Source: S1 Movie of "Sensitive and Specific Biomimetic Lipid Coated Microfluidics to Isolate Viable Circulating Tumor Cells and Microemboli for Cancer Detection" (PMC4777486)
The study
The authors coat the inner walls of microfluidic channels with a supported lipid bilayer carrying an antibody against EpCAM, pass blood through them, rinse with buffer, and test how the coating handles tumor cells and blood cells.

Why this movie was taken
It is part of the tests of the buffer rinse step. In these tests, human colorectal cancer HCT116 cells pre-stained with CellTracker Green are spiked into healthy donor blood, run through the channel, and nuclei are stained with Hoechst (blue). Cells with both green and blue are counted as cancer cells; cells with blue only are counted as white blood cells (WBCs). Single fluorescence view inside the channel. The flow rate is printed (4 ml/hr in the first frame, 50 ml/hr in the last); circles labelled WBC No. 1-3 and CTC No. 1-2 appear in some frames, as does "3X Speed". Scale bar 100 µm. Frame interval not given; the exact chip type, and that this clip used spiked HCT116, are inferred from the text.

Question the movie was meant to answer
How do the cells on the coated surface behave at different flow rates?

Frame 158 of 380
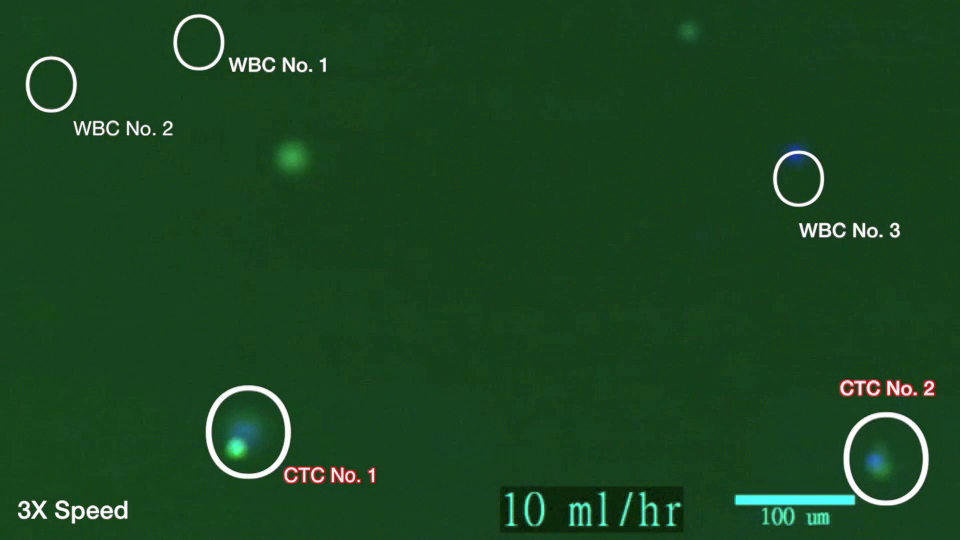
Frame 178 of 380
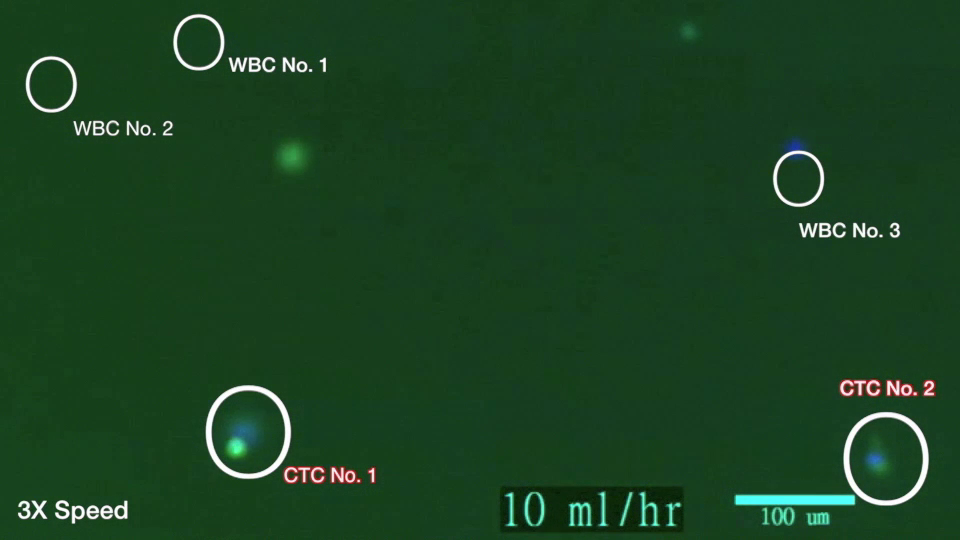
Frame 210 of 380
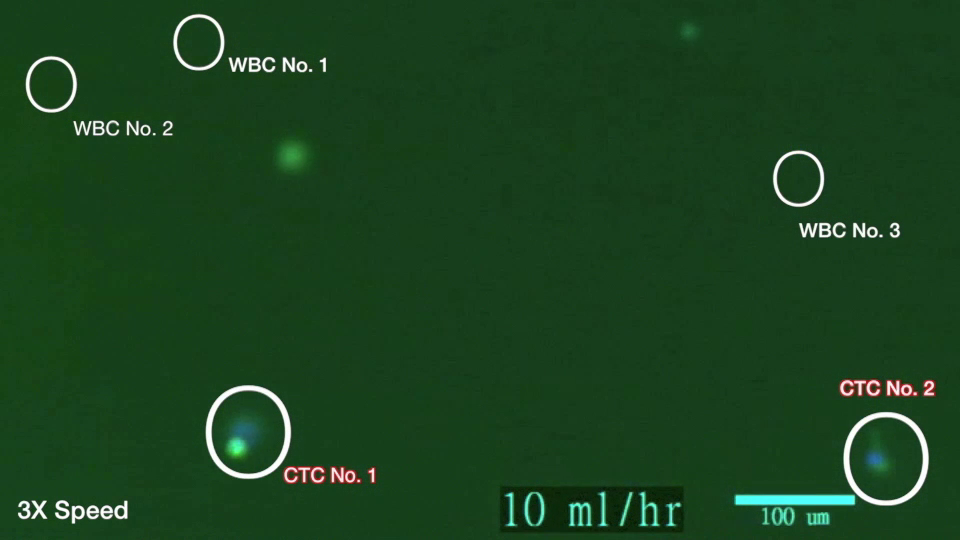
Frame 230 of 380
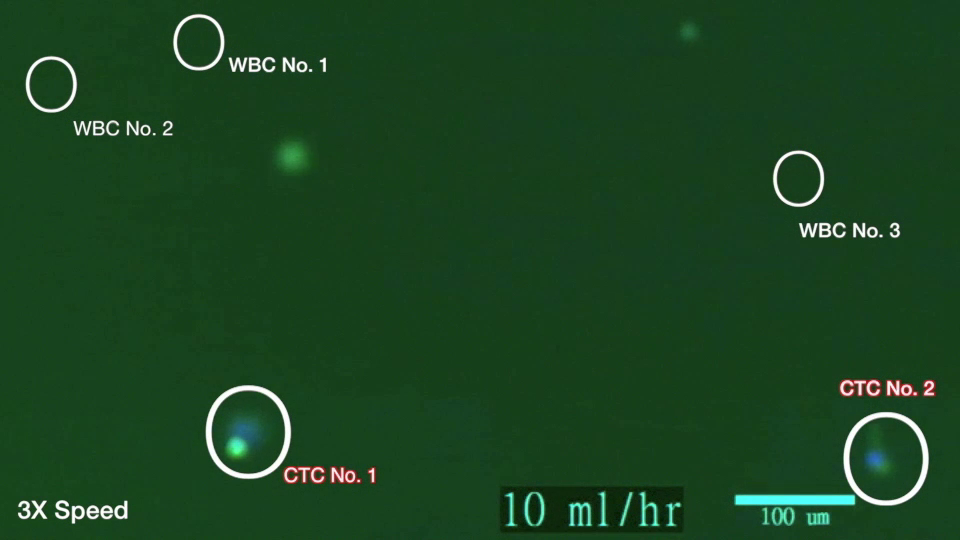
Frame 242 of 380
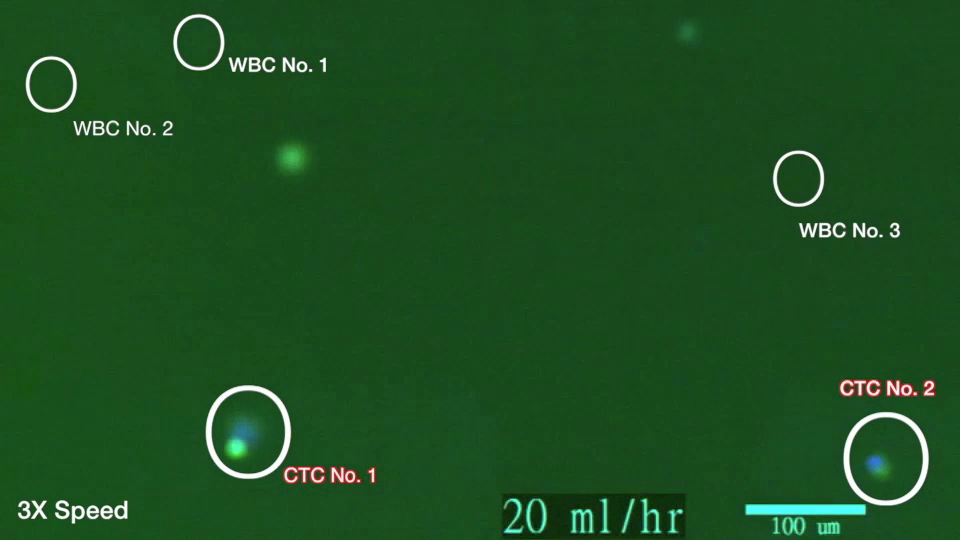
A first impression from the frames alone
CTC No. 2 draws out a long CellTracker-filled extension at 10 ml/hr while its nucleus stays nearly in place. Seen: a shoulder already faint at 4 ml/hr grows gradually into a dim extension pointing downstream, reaching at least 34 µm from the brightest part by frame 230, then slows. Nothing similar forms on CTC No. 1. Inference: drag pulls out a bleb or weakly attached cytoplasm until membrane and cortical tension balance it. A captured tumor cell would then be a soft body on firm anchors, and shed material could be lost into the rinse.

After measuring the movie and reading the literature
Captured cell draws out, then loses, a tail
During a rinse, one captured tumor cell of the four green cells in view slowly paid out a downstream tail of dyed cytoplasm holding about a fifth of its dye, and in the next clip the tail and most of that dye were gone while the nucleus was still held.

A tumor cell held by antibodies is usually scored as kept or lost. In this movie one kept cell, of four green cells in view, seems to lose part of itself. The cause cannot be tested here: there is no no-flow control, z-stack or outflow sample, and the moment of loss falls in an edit.

The extension is real. Flow runs up the image, since the three labelled white cells move that way before leaving. CTC No. 2 has a slight downstream shoulder at 4 ml/hr. During the 10 ml/hr clip its tip advances about 0.25 µm per frame, and green peak to tip lengthens from about 22 to at least 33 µm. The drawn ring hides the end, so the apparent plateau gives no evidence of a force balance. The nucleus shifts by about 3 µm.

The dye budget is the most telling measurement. While the tail brightens the cell body dims, and their sum stays roughly level. That argues against a neighbour or reflection and for cytoplasm leaving the body. The slow tip argues against a free dye plume. The tail's blue/green ratio is like a green-only cell's, so no nucleus is seen to travel in it.

The first reader placed the end at frame 242. The tail is present at 232 and gone at 233, where the film is cut to 20 ml/hr. The body did not regain the dye: total green fell by 18, 26 or 29% with three masks, while two reference cells changed by under 4%. Loss is therefore more likely than retraction. Against this, several cells step back upstream at each cut, focus and gain change, and the lone reference cell varies by 11% at another cut.

CTC No. 1, the lone cell and the faint cell make no such tail at 10 ml/hr; CTC No. 1 lengthens downstream at 50 ml/hr. S2 Movie tests bubble release, and its cells look round beforehand, so repetition is untested.

The paper uses the movie to say that HCT116 cells stayed bound at 50 ml/hr and calls the rinse shear harmless. Fig 2C counts detachment only. No mention of tails or lost cytoplasm was found.

Shear-driven shedding of nucleus-free fragments by tumor cells is known in narrow bifurcations (PMC12376581), and tethers of similar length in rolling neutrophils (PMC4928115). What is left as new is the setting: an antibody-held cell in an open rinse. A membrane dye, z-stacks, continuous filming across flow steps and dye-positive particles in the outflow would decide it.

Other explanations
1. Separate out-of-focus object or reflection (about 5%). For: blurred view. Against: body green falls as tail green rises, growth starts at the cell, no other object shows a ghost.
2. Dye plume from a leaking cell (about 8%). For: dye is finally lost. Against: a plume should reach full length at once, whereas this tip advances about 0.25 µm/frame (inference).
3. Full retraction when flow was paused at the cut (about 20%, for the ending only). For: nucleus, lone cell and CTC No. 1 step back upstream at 232/233 (3.2, 1.5, 0.5 px; faint cell 0.35 px), and the small shoulder shortened at 132/133. Against: the body gained no green at the cut.
4. Refocusing or gain change hid the tail (about 15%, for the ending only). For: background rises from about 62 to 73, lone-cell area shrinks 536 to 480 px, and reference totals vary by up to 11% at another cut. Against: references changed under 4% at this cut, and the tail had been 14-20 grey levels above background.
5. A second, weakly attached stained cell or piece sliding off (about 8%). For: CTC No. 2's green and blue centres are offset, and CTC No. 1 looks like two bodies. Against: no second nucleus in the tail; the tail is continuous and narrowing.
6. Active protrusion or death-related blebbing unrelated to flow (about 7%). Not excluded without a no-flow control.

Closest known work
Nearest: PMC12376581 (opened by passages): CTCs and cancer cell lines shed nucleus-free cytoplasmic fragments, shear-driven, when passing capillary-sized bifurcations; it says such shedding was seen earlier in vivo and attributed to shear. Same: shear removes nucleus-free cytoplasm. Left as new: one antibody-held cell, on a lipid-coated wall in an open rinse channel, drawing out a tail slowly.
PMC4928115 (opened by passages): neutrophils rolling at 10 dyn/cm2 form 2-30 µm rear tethers; downstream slings form when tethers break. Same: long extensions at similar stress. Different: anchored thin membrane tethers on rolling leukocytes.
PMC6857480 (opened by passages): review of adherent cells under shear; says the simple detachment model it describes ignores deformability.
PMC4891134 (abstract only): lipid-tethered tumor cells with microtentacles; active protrusions, no rinse.
PMC6391022 (abstract only): bleb inflation by cytoplasm at constant cell volume; not flow-driven.
No paper on rinse-induced cytoplasm loss from antibody-captured CTCs appeared in 10 searches.

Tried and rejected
First tip and centroid trackers locked onto the drawn ring or scale bar; their CTC No. 2 lengths were discarded and redone below row 425. The a check totals include part of the ring and were not used. Tail-width values of 1.7 µm and 2.5 µm hit the ring and were discarded. The loss was checked against the lone cell, the bright part of CTC No. 1 and the two other cuts. A freed fragment was looked for in a whole-field difference image after the cut: none seen, which does not count against shedding because flow would clear it. Tail blue fits blue/green overlap and was not taken as DNA. Reopening S1 as another movie was refused.

